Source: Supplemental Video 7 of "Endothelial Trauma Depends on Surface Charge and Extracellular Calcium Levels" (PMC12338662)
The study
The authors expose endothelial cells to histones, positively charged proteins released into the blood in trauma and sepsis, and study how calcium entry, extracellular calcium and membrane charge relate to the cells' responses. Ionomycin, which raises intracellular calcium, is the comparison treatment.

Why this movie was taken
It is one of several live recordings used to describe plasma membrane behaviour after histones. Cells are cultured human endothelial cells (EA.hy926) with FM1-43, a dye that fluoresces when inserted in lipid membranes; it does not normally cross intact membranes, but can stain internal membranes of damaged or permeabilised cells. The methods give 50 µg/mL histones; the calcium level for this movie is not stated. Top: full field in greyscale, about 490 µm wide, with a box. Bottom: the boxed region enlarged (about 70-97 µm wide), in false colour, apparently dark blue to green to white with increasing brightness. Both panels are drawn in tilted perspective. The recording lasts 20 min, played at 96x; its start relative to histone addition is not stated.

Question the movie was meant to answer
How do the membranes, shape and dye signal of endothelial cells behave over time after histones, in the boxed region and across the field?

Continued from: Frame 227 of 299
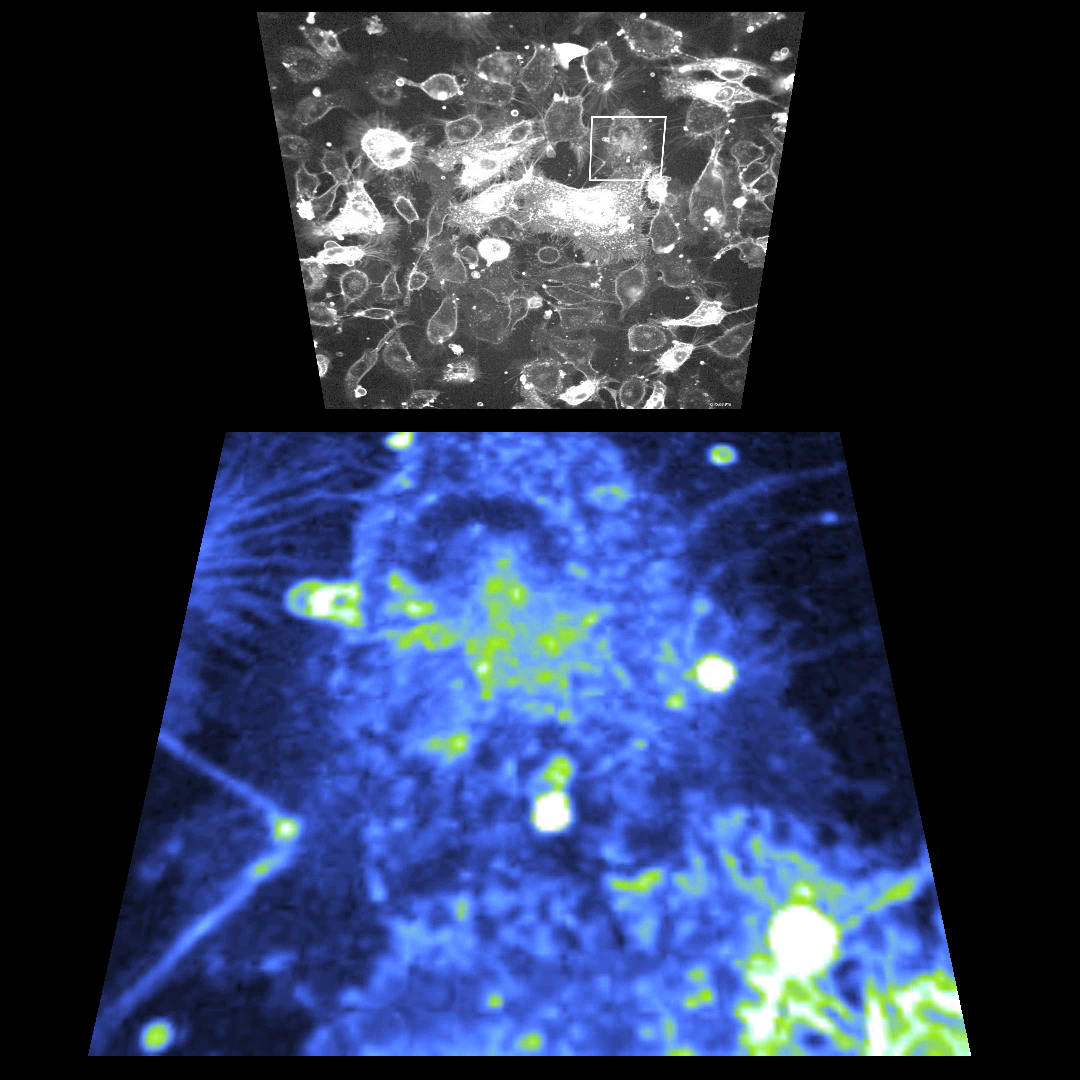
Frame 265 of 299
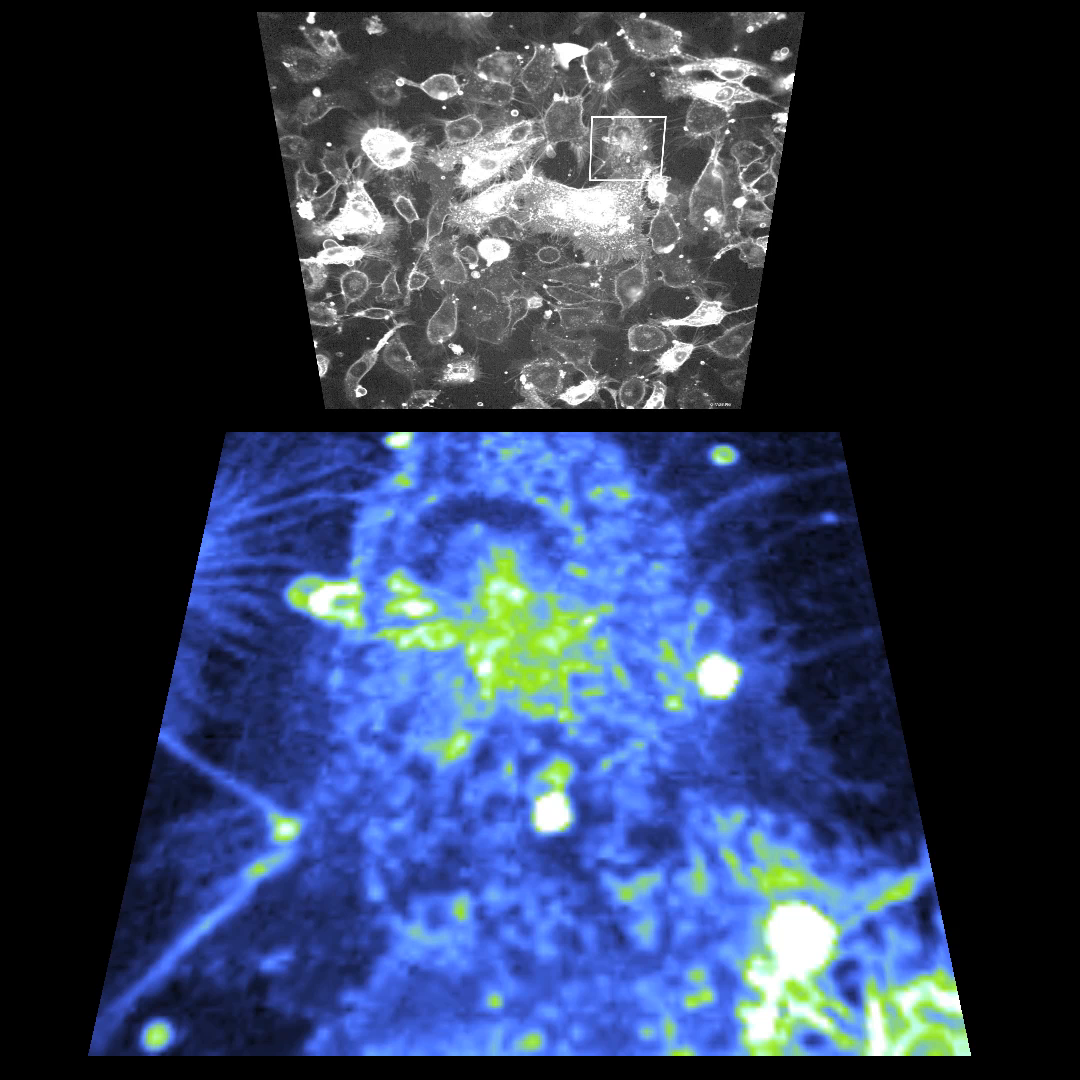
The thin, spread cell goes on filling its internal membranes with FM1-43, without an abrupt jump. Over these 2.5 minutes its perinuclear patches merge into a denser network with brighter knots, and new puncta and short rods light up around the nucleus and toward the cell's sides, mostly in place. The wider spread fits slow leakage into existing organelles, perhaps Golgi, ER and mitochondria, though endocytic delivery could still add to it. The nucleus stays darker, as expected for a dye that fluoresces in lipid. The cell neither rounds up nor retracts, so dye entry here precedes any visible collapse; whether it could still reseal is unknown.

Beside the large sphere, folds regroup into a brighter tuft while the short ridge along the margin breaks up, but far more slowly than in the earlier ruffling, so the actin-driven activity is running down.

Near the field's lower edge, a spindly cell's process brightens to nearly its full level within about a minute while its cell body stays dim, so dye probably enters locally in the process, although membrane bunching could add to it. A cell at the right edge also gains streaky internal staining, and the lower-left cell goes on filling. Most other cells barely change.

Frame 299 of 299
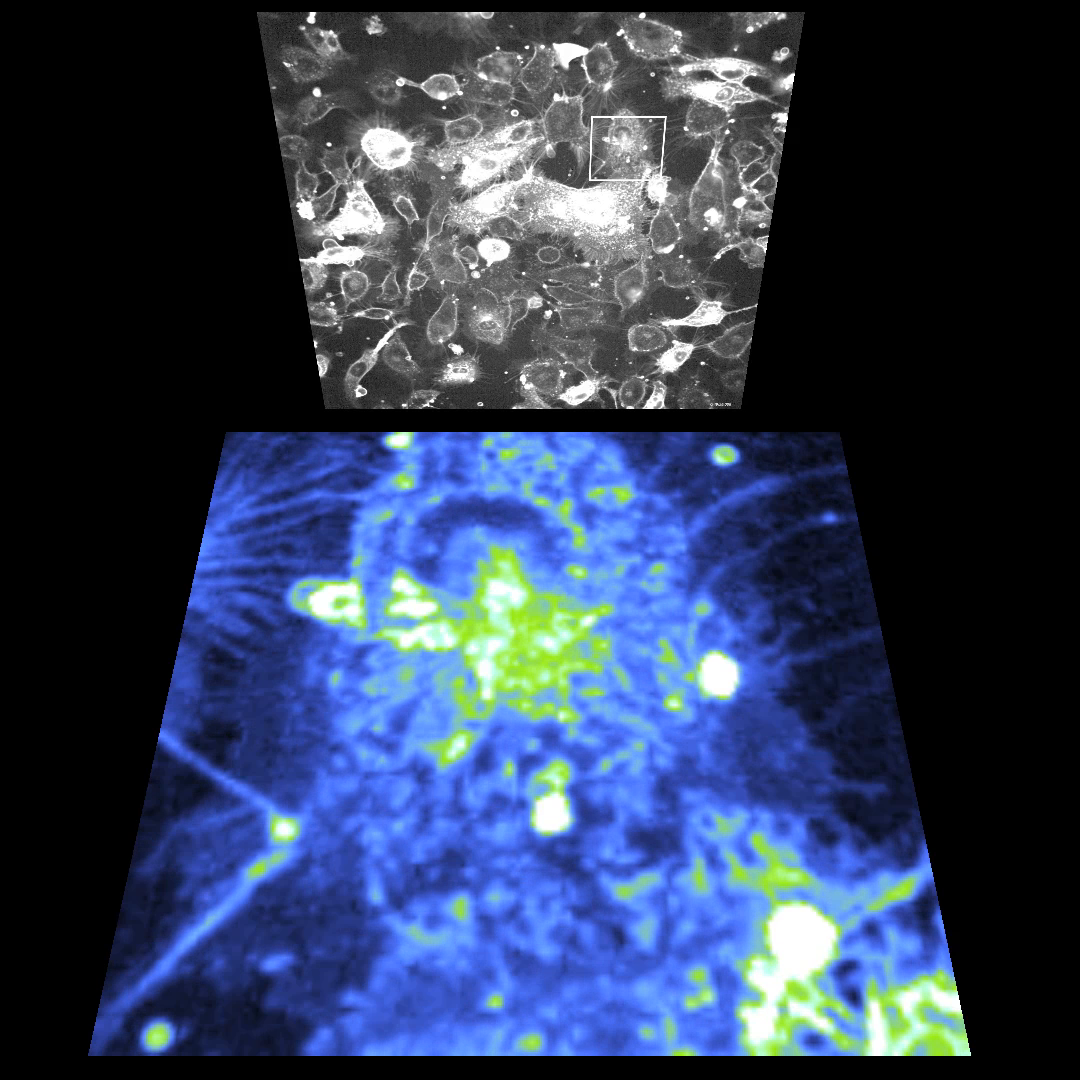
The endothelial cells are still becoming permeable one at a time, and another cell now takes up FM1-43 several times faster than the boxed one. Below the large central cluster, a cell that had been dim with a faint outline gains bright staining around its nucleus, starting soon after the interval begins and still climbing at the end, about two minutes later. It does not visibly shrink or round up, so dye entry again comes before any collapse. Inside its darker nucleus a few small bodies become visible, probably nucleoli or folds of the nuclear envelope; nucleoli would mean that dye moves through the cytosol, which favours a leak over endocytosis. The faster rise suggests larger or more numerous lesions or open channels, though none is resolved.

The thin, spread cell continues its slower loading. Its perinuclear network brightens with little further spread, as expected if dye keeps partitioning into membranes already reached. Its outline holds. In the spindly cell near the lower edge, staining now extends from the process into the cell body, which supports dye entry there.

Folds along the bottom margin and beside the large sphere barely rearrange, continuing a decline that began many minutes ago rather than a sudden pause. Most other cells keep their shape and staining, so sensitivity remains uneven at the end of the recording.

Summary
Endothelial cells depend on an intact plasma membrane to keep calcium low inside. Histones, in other work, bind membrane phospholipids, alter permeability and let calcium in [PMC5520745]. Here, FM1-43 shows the surface membrane and, where it gains access, internal membranes.

At the start, many cells had stained rims, while a central cluster was already bright throughout; an earlier recording of this field shows it had filled within the previous ten minutes or so, after many cells had drawn back. The margin along the bottom of the boxed region ruffled most strongly in the first 10 min, then subsided gradually and was nearly still by 20 min. The thin, spread cell above it stayed speckled until about 9 min. Its perinuclear membranes then loaded at a fairly steady pace, forming a connected cluster by about 15 min and a dense network by 20 min, while its nucleus stayed darker and its outline held.

Across the field, other cells filled one by one throughout (times at half of each rise): a cell near the lower edge at about 4 min, the rounded cell left of the cluster at 4–5 min, one at the lower right at 6–7 min, one at the left side at about 10 min, one at the lower left at 14 min, a spindly process at 15–16 min, and a cell below the cluster in the last 2 min. The left-side cell swelled into lasting blebs as it filled; most others kept their shape.

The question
This movie answers the question largely for this field. It shows local ruffling that runs down (frames 20–227), gradual internal loading of the boxed cell without rounding or visible retraction (frames 130–299), and uneven, cell-by-cell filling, sometimes with blebs (frames 39–299). Gradual leakage best fits the boxed cell's in-place staining; endocytosis and passage through open channels, which admit FM1-43 in sensory neurons [PMC1779769], are not excluded. The movie cannot show that histones caused these events, because there is no untreated comparison or known addition time. In one of the paper's ionomycin recordings, many cells also load internal membranes and bleb, so a calcium rise may be enough, but calcium and membrane charge were not measured here. One field cannot give a reliable fraction affected.

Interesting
1. The ruffling margin borders two cells already full of dye, the corner cell and the cluster, and may belong to one of them (frames 20–227). If so, permeabilised cells can keep enough ATP and actin control to remodel for many minutes. Confidence is low to moderate, because cell boundaries overlap. Test with a sparse membrane label, an actin reporter and an ATP sensor.

2. Blebs may mark where a barrier is about to fail. In the left-side cell, a bulge appeared roughly half a minute before the interior brightened (frames 129–153). Beside the boxed cell's thread, an anchored round body appeared before that cell clearly loaded and grew to about 4.5 µm by 17–18 min (frames 77–265). The order is clear in the first case; in the second, a docked vesicle would look similar. Test with annexin A5 and ESCRT-III reporters, an impermeant nuclear dye and z-stacks.

3. Neighbours differ in both timing and rate: the boxed cell loaded over about 10 min, the left-side and below-cluster cells mostly within 2 min, and several never filled. Lesion size, repair capacity, channel opening or histone binding may differ. The differences are fairly certain, their cause unknown. Test with labelled histones, calcium imaging and organelle markers, with and without channel block or endocytosis inhibition.

